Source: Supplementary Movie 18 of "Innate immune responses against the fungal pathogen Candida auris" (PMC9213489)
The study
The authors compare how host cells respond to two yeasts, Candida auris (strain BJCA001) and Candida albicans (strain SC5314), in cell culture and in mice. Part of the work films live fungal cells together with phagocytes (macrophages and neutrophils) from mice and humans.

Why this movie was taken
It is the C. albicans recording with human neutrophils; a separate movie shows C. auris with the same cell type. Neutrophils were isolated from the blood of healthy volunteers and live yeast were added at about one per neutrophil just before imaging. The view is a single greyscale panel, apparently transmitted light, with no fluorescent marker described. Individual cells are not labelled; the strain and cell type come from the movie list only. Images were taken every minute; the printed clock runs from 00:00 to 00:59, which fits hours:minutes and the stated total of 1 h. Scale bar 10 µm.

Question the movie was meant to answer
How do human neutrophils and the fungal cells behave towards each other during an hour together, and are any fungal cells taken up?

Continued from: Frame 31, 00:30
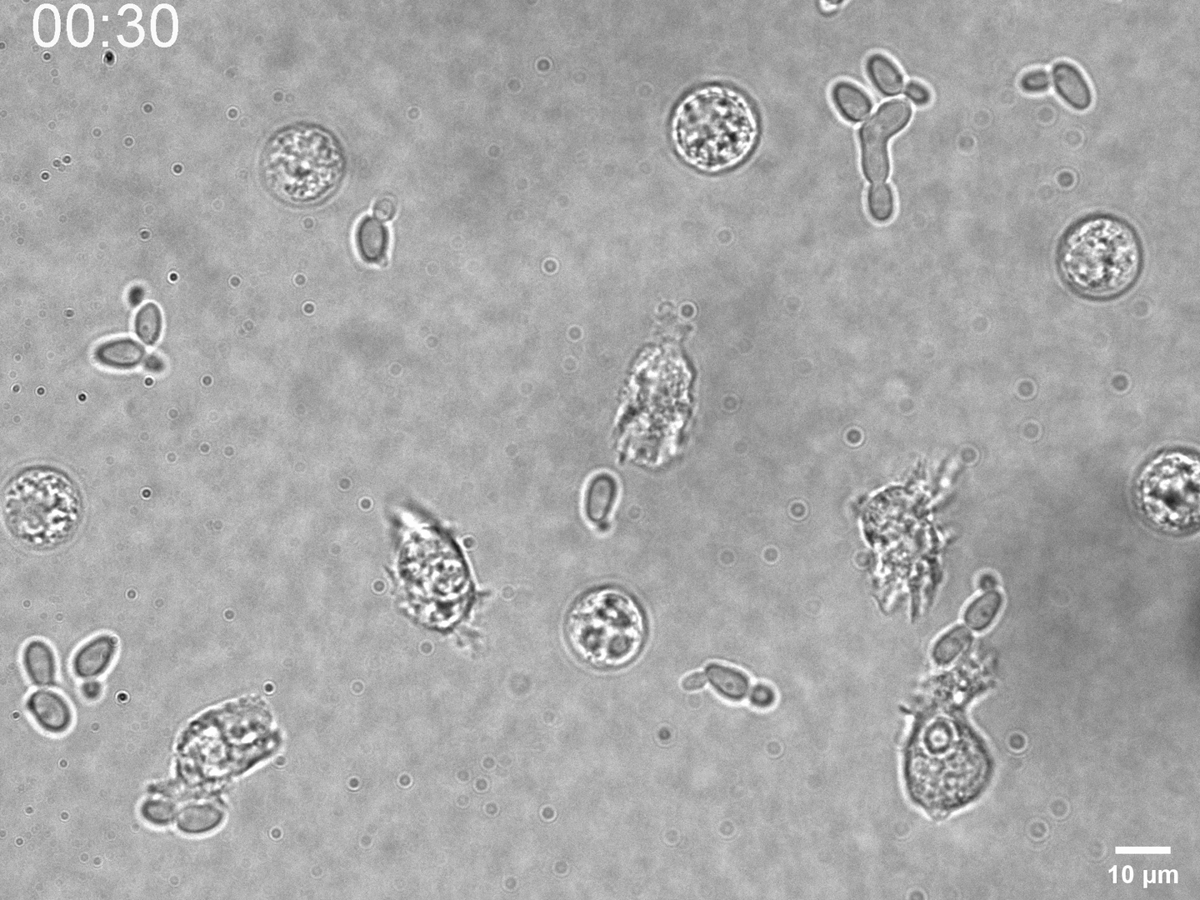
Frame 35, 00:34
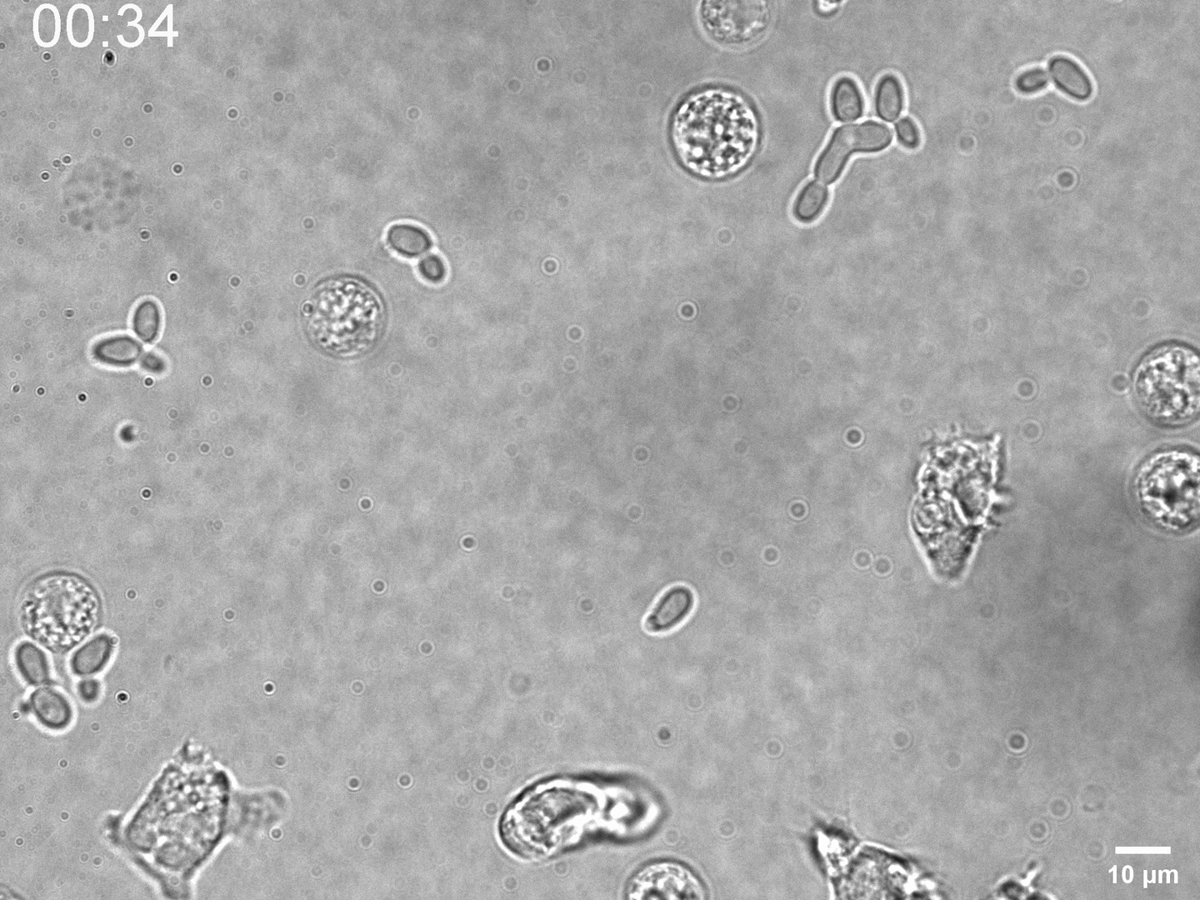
The neutrophils have shifted from handling yeast to ingesting them, with two more probable uptakes between 00:30 and 00:31. The spiky neutrophil now covers the spot where its pair lay and stays there. A smooth, yeast-sized oval fills a bulge at its side at 00:32, and it then rounds and re-spreads without releasing yeast, so its push became engulfment. The neutrophil with the lobe over another pair also closes over both yeast. It then crawls off, about 16 µm in the last minute, carrying a round compartment and an angular pale one, which fits phagosomes that do not stall its actin-driven front.

The uptake of the elongated pair gains strong support. At 00:32 two sharply bounded ovals lie inside that neutrophil's outline, one about 12 µm and one about 8 µm long, matching the pair's two cells, and at 00:33 a long one has moved with it. Both members are thus accounted for, and the free yeast must be the displaced single one. The neutrophil then contracts into a compact, refractile body.

Two motile neutrophils converge on a double-budded pair. One grips its end at 00:32, and by 00:33 the pair is gone, making this a candidate uptake, though concealment remains possible as both cells head out of view.

The single yeast escapes despite passing neutrophils. A still-round neutrophil touches the yeast trio without a cup, so activation state probably matters more than contact.

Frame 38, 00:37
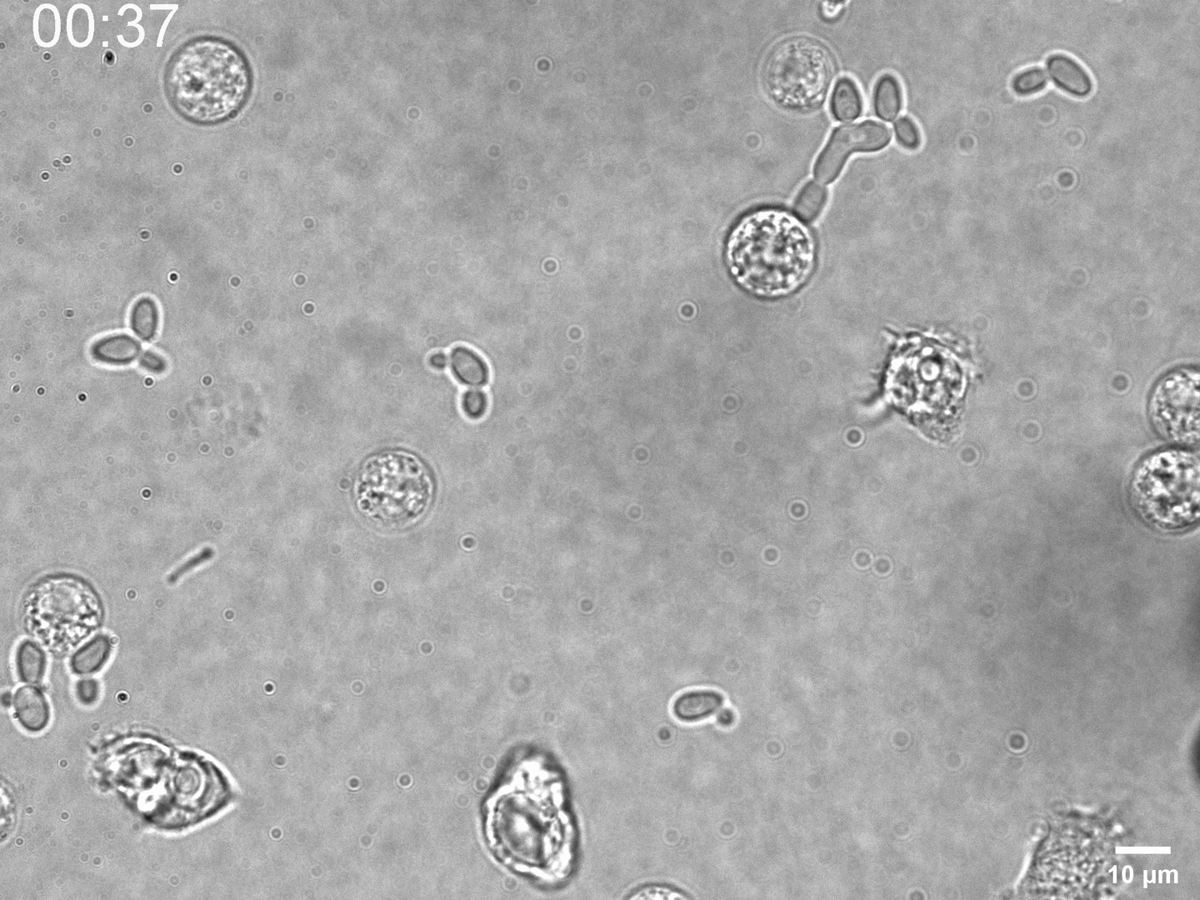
The feeding neutrophils keep remodelling around what they have probably swallowed, while the round ones still only bump into yeast. The carrier that had crawled off covers about 20 µm in the first minute, ragged side leading, then stalls and rounds up around a sharply bounded, ring-like compartment. The formerly spiky neutrophil stays spread until 00:36, then contracts by 00:37, revealing a concentric oval compartment. The compact carrier also shows a yeast-sized oval. These outlines fit phagosomes made visible as the cells thicken, and none of the three visibly expels yeast, though killing cannot be judged.

The earlier candidate uptake of the double-budded pair is less secure: a yeast-like outline lies outside those neutrophils at both 00:35 and 00:36, and by 00:37 one is spread over that spot.

Several round neutrophils, the single yeast and a loose budding pair all drift the same way, so flow probably carries them; the stationary branched cluster and trio are presumably adherent. Two round neutrophils thus reach the branched cluster without forming visible cups. Free yeast keep budding, without clear hyphae.

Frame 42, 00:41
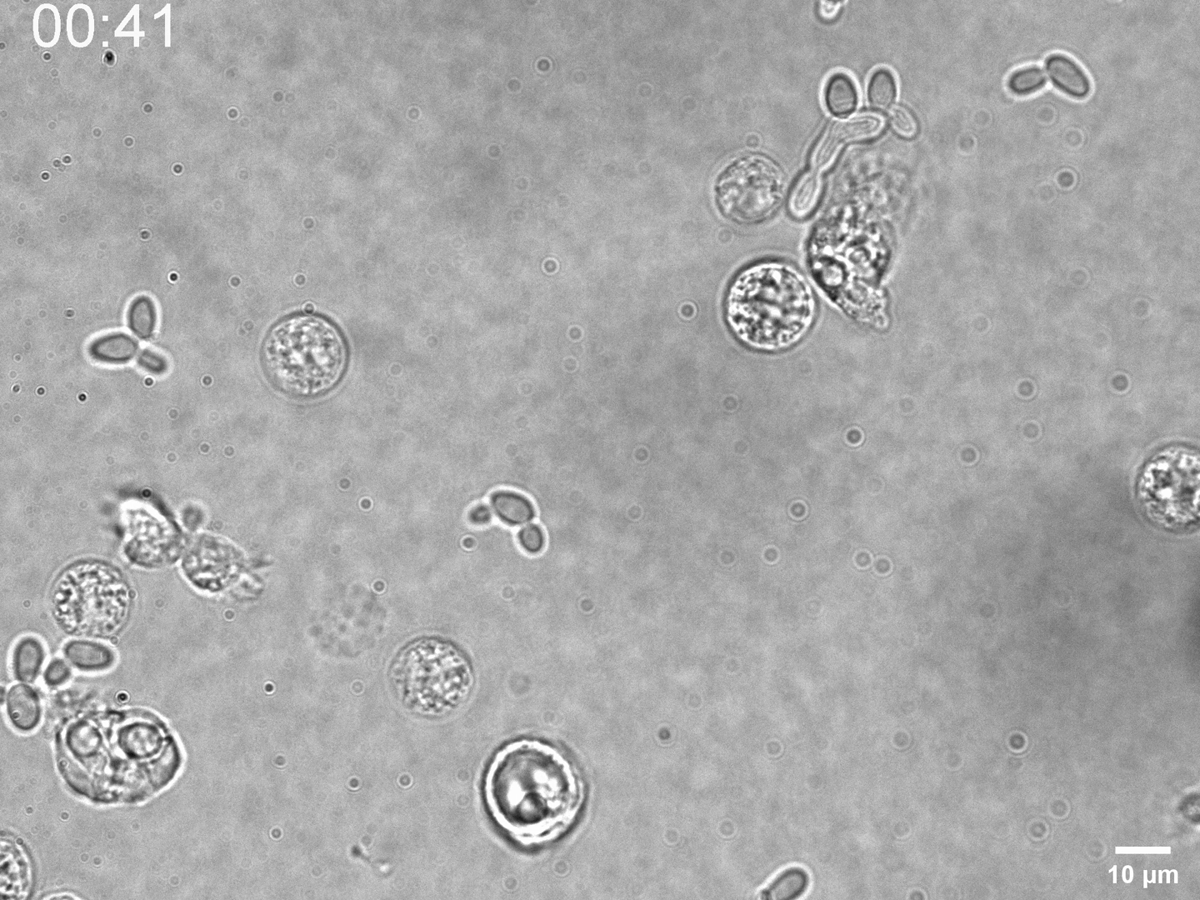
Neutrophils that have already fed are still behaving as active phagocytes. The carrier nearest the branched yeast cluster keeps a sharply bounded round compartment inside while it re-polarises. It touches a round neutrophil at 00:39, then moves about 15 µm in the last minute and spreads a thin granular lamella alongside the cluster. The nearest yeast cells turn pale just then, more likely tilted out of focus than damaged, and all remain outside.

The carrier beside the yeast trio now shows two separate compartments, each about 8 µm across, from 00:38 onward. This fits its swallowed mother-bud pair and strengthens that uptake. The compact carrier draws in a brief protrusion and becomes a smooth, refractile sphere around a large inclusion, so cortical contraction is likely, but early death cannot be excluded.

A new ragged neutrophil crawls in at about 30 µm/min and becomes constricted, or is two cells touching. Round neutrophils still slide off yeast without cups, and the free double-budded yeast's smaller bud enlarges.

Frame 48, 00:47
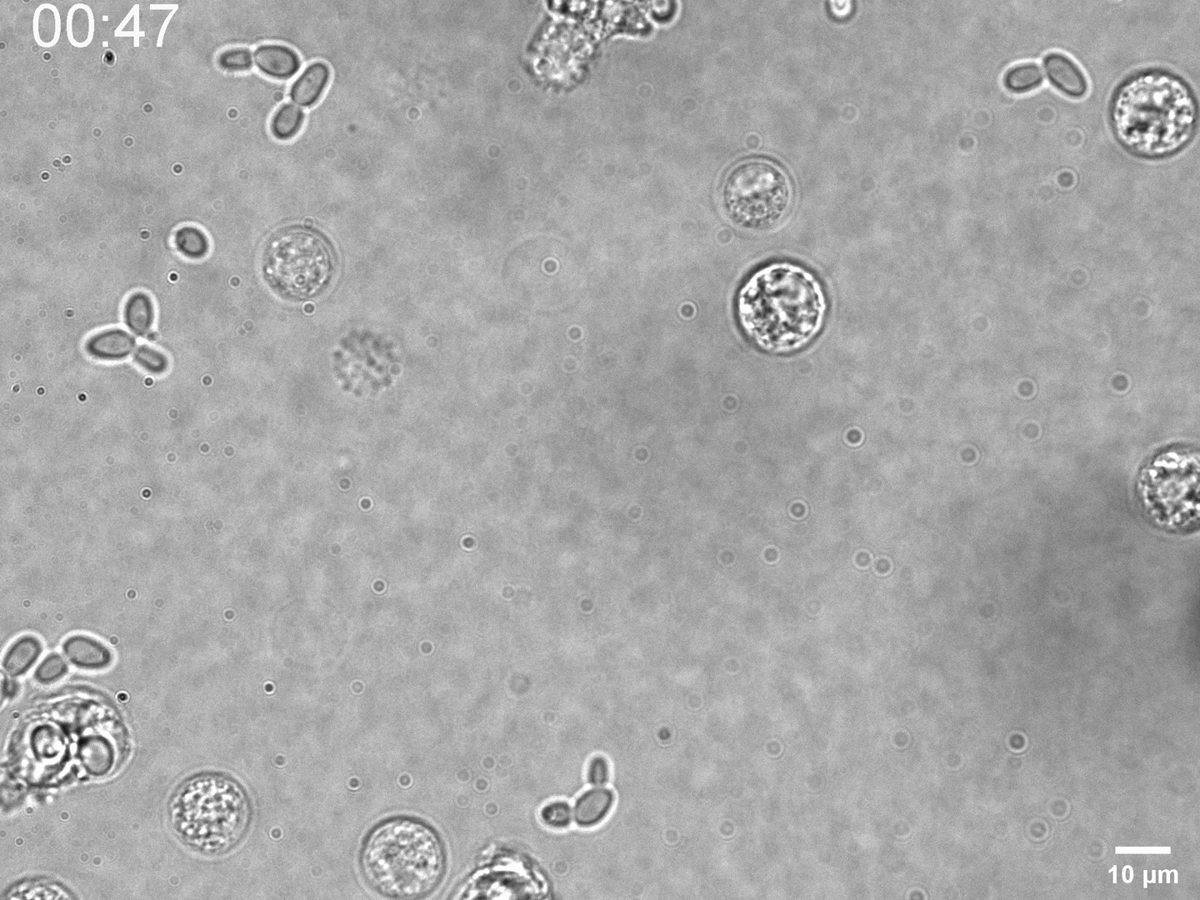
The carrier beside the branched *C. albicans* cluster is now driving it along rather than swallowing it, so a loaded neutrophil can still engage and move a target apparently too large to engulf quickly. From 00:42 the cluster tilts and swings against the carrier's ragged front, while the tapered rear trails. By 00:44 both have moved nearly 30 µm together, with the cluster ahead, and they then reach the field's edge. Free round neutrophils meanwhile drift roughly the opposite way at about 16–19 µm/min, and two round ones close to the cluster hardly move, so the carrier rather than flow must supply the force. Pushing fits the geometry best, though adhesion to the front may help. The cluster was less firmly adherent than I suggested. The carrier shows two compartments at 00:44, which supports its earlier uptake of both yeast.

The carrier beside the trio keeps two sharply bounded compartments, so neither yeast has been visibly broken down since 00:38. The compact carrier puts out a protrusion at 00:42 and re-spreads from 00:45, which argues against early death. The constricted neutrophil becomes one flattened, ragged body, favouring a single cell, and leaves the view at about 27 µm/min.

Round neutrophils and loose yeast share a drift, probably flow. The double-budded yeast and the trio keep enlarging buds, without clear hyphae. No new uptake is visible.

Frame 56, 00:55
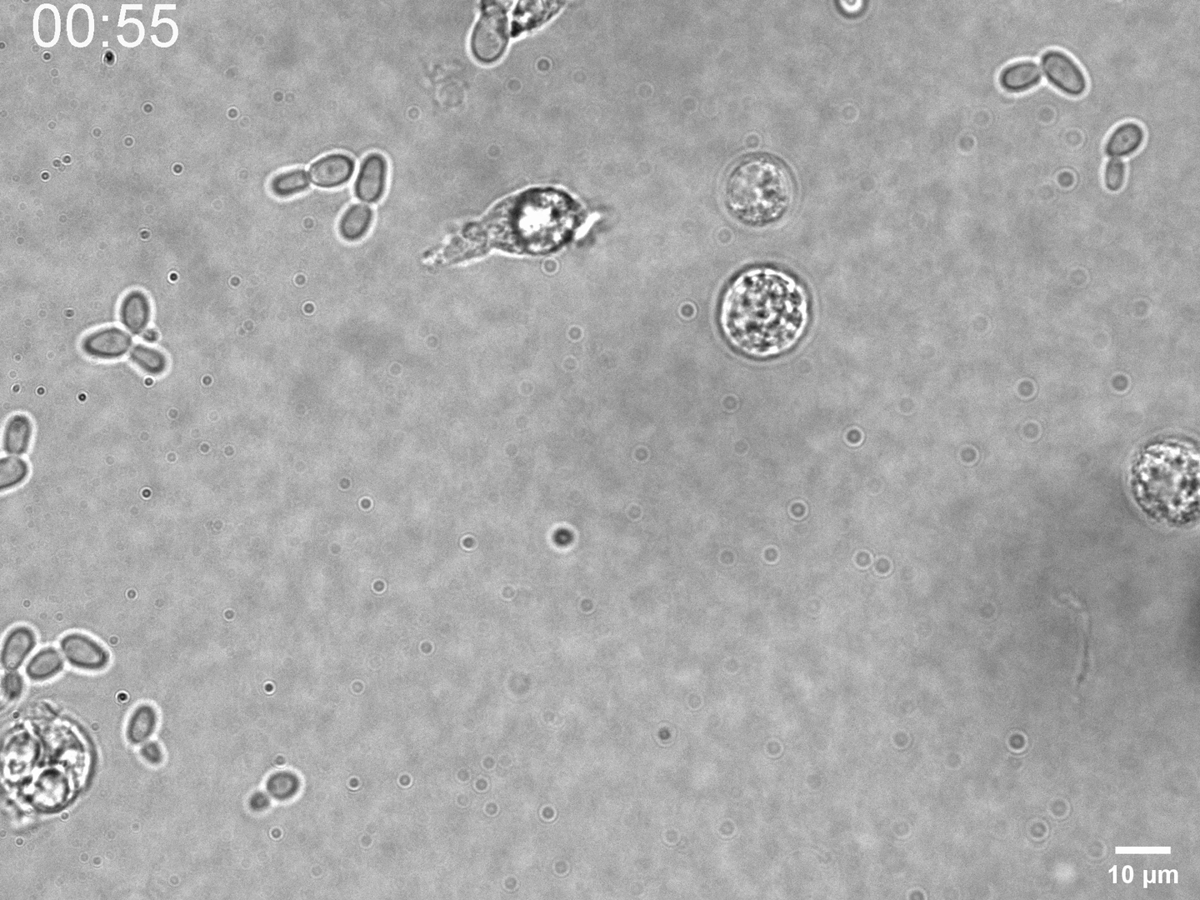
The carrier beside the trio almost loses a yeast it had appeared to hold, and then covers it again. At 00:48 one oval compartment bulges at its margin. At 00:49 a smooth oval about 7 µm across sits almost wholly outside the granular cell body, with a sharp wall and a halo like those of the free yeasts. By 00:50 the neutrophil has stretched that way and a similar oval lies within its lobed end, and by 00:52 the cell is round again with no yeast left beside it. The phagosome may never have fully closed, or the yeast was partly expelled and retaken; a yeast still in a thin membrane pouch would look the same. Non-lytic expulsion of *C. albicans* is known in macrophages (PMC3430864), but here no release is completed. Several round profiles now fill the cell, so the yeast, other vacuoles and nuclear lobes cannot be told apart. The two budding yeasts near it are not expelled prey: both drifted in, one sliding around the trio, and it captured neither.

A new motile neutrophil enters at 00:52, and by 00:54 its thin ragged edge overlies one cell of the four-cell yeast chain, which looks pale. By 00:55 the chain is whole but turned, and what is probably the same neutrophil lies about 47 µm away, compact and refractile with a thin granular tail. Partial detachment and flow probably helped that jump. Round neutrophils remain unpolarised, and the yeasts keep budding without clear hyphae.

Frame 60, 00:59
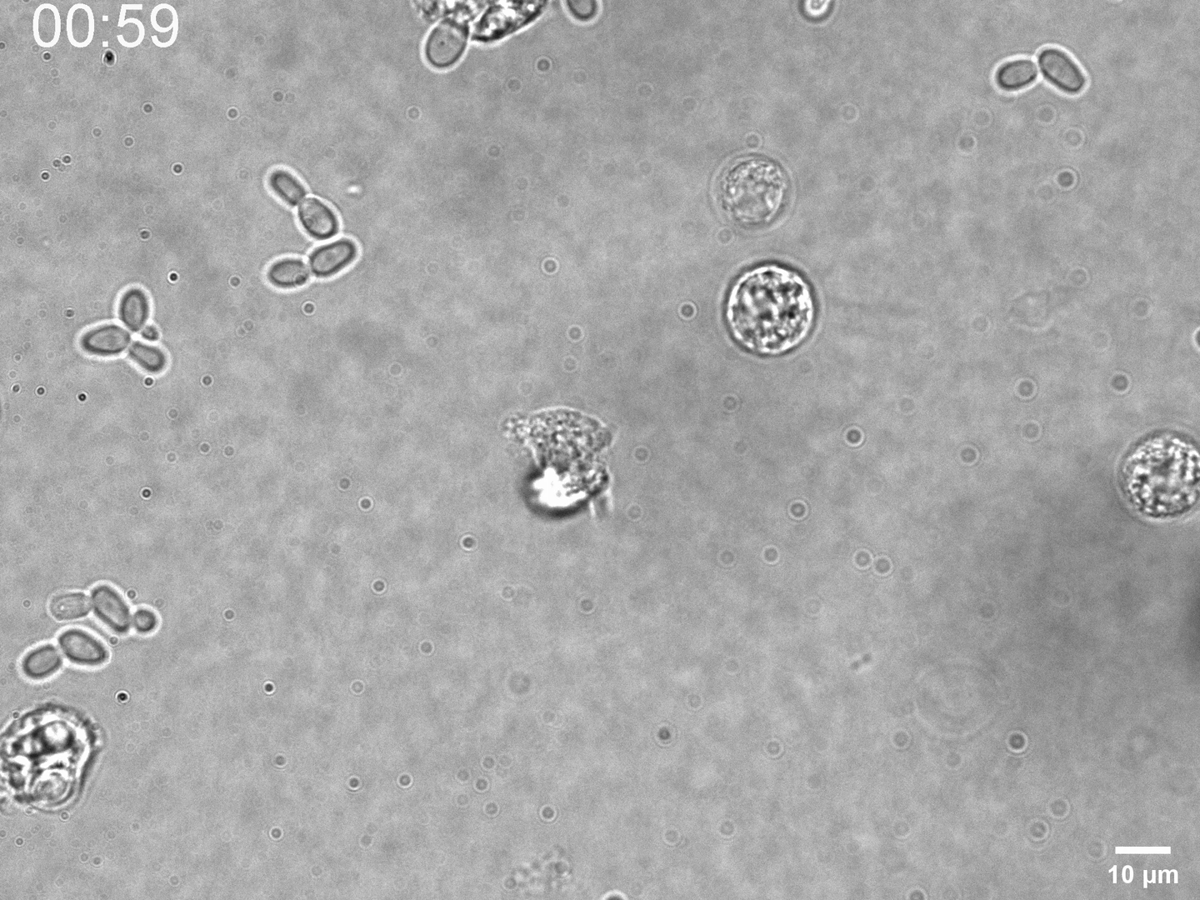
The free neutrophil keeps exploring without catching yeast, alternating between gripping the substrate and losing that grip. It re-spreads at 00:56, then shifts about 35 µm toward a round neutrophil. There it looks constricted (or is two touching cells), before turning away about 29 µm. A faint granular remnant drifts roughly 25–45 µm/min through the field, so flow could contribute to the first shift. By 00:59 a flat granular lamella lies upstream of a bright, probably lifted body, as if its adherent front were resisting flow.

The carrier in the lower corner touches a drifting budding yeast at 00:56 but lets it pass, then becomes irregular with less distinct compartments. Another budding yeast joins the pair beside it by drift, not division. At the upper edge, a neutrophil and adjoining yeast shift together about 8 µm without visible engulfment.

Over the hour, motile neutrophils made several probable uptakes, while round ones made none visible. Uneaten yeast kept budding without clear hyphae; killing remains untested here. An hour without germ tubes is unexpected if the conditions favour hyphae, because *C. albicans* forms true hyphae and *C. auris* generally does not (PMC6384714). In the companion human-neutrophil recording, it is the yeast listed as *C. auris* that filaments, so the strain label should be treated with caution.

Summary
Neutrophils find yeast by actin-driven crawling, and they must engage a yeast firmly before membrane can close around it. At 00:00 nearly all were round and one was already polarised. By 00:12 a second had activated in view, and more motile cells arrived later from outside, crawling at roughly 10–37 µm/min. Early contacts were loose: yeast were touched, pushed or dragged, then left. The first probable uptake came at 00:13–00:14. Motile neutrophils then met one another repeatedly (00:19–00:27) before most probable uptakes occurred, at 00:28–00:33. Afterwards carriers rounded, re-spread or crawled while holding sharply bounded compartments, probably phagosomes. One drove a branched yeast cluster nearly 30 µm (00:42–00:44), and another had a yeast almost clear of its body at 00:49 before covering it again. No clear new uptake followed, and by 00:59 few motile cells remained in view, partly because several had left. Round neutrophils mostly drifted and took up nothing visibly. Free yeast kept budding without clear hyphae, so the fungus outside the neutrophils was still growing.

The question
The movie answers this partly. Behaviour is clear: motile neutrophils explore, push and sometimes engulf yeast, whereas round ones bump into yeast without forming cups. Uptake is likely but inferred. The best case is the elongated mother-bud pair: free at 00:28, covered at 00:29, and followed at 00:32 by two ovals inside the neutrophil, about 12 and 8 µm long, matching the pair's two cells. Two pairs covered at 00:30–00:31 are also strong, because their carriers later show compartments, although one of these yeasts was nearly outside again at 00:49, so full closure is uncertain there. The 00:13–00:14 uptake is probable; the 00:32–00:33 double-budded pair is insecure; a single yeast lost from view at 00:27 was only displaced. Without a marker or depth information, yeast beneath a cell cannot be fully excluded. Killing and uptake rate are not addressed. The strain is also uncertain. These yeast make no germ tubes in an hour, whereas the yeast listed as *C. auris* in the companion human-neutrophil, mouse-neutrophil and human-macrophage recordings do. That is the reverse of the usual biology (PMC6384714), so swapped labels are possible and any comparison of the two species from these movies needs the originals checked.

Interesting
First, uptake tracked activation: contact with round neutrophils never visibly led to engulfment. Priming or adhesion may be limiting, or the round cells may be damaged. I am fairly confident of the pattern, not the cause. Viability and activation markers (CD11b, CD62L), with and without priming or serum, would test it.

Second, neutrophils met repeatedly before most of the uptakes. This could reflect a leukotriene B4 relay, which organises neutrophil swarms on *Candida* clusters in mice and has redundant partners in human cells (PMC9576560), or a shared fungal cue, but chance is plausible; confidence is low. Tracking many fields with and without BLT1 blockade, against randomised tracks, would help.

Third, carriers dealt incompletely with some targets. One drove a branched cluster against the prevailing drift without visibly engulfing it, suggesting that size or shape limits closure; the movement is clear, the limit is a guess. Another exposed a yeast at 00:49 and re-covered it within a minute or so, which could be an unsealed phagosome or aborted expulsion. An outside-only yeast stain with labelled membrane and actin, in three-dimensional imaging of single cells and clusters, would separate failed closure from expulsion, weak recognition or exhausted capacity.

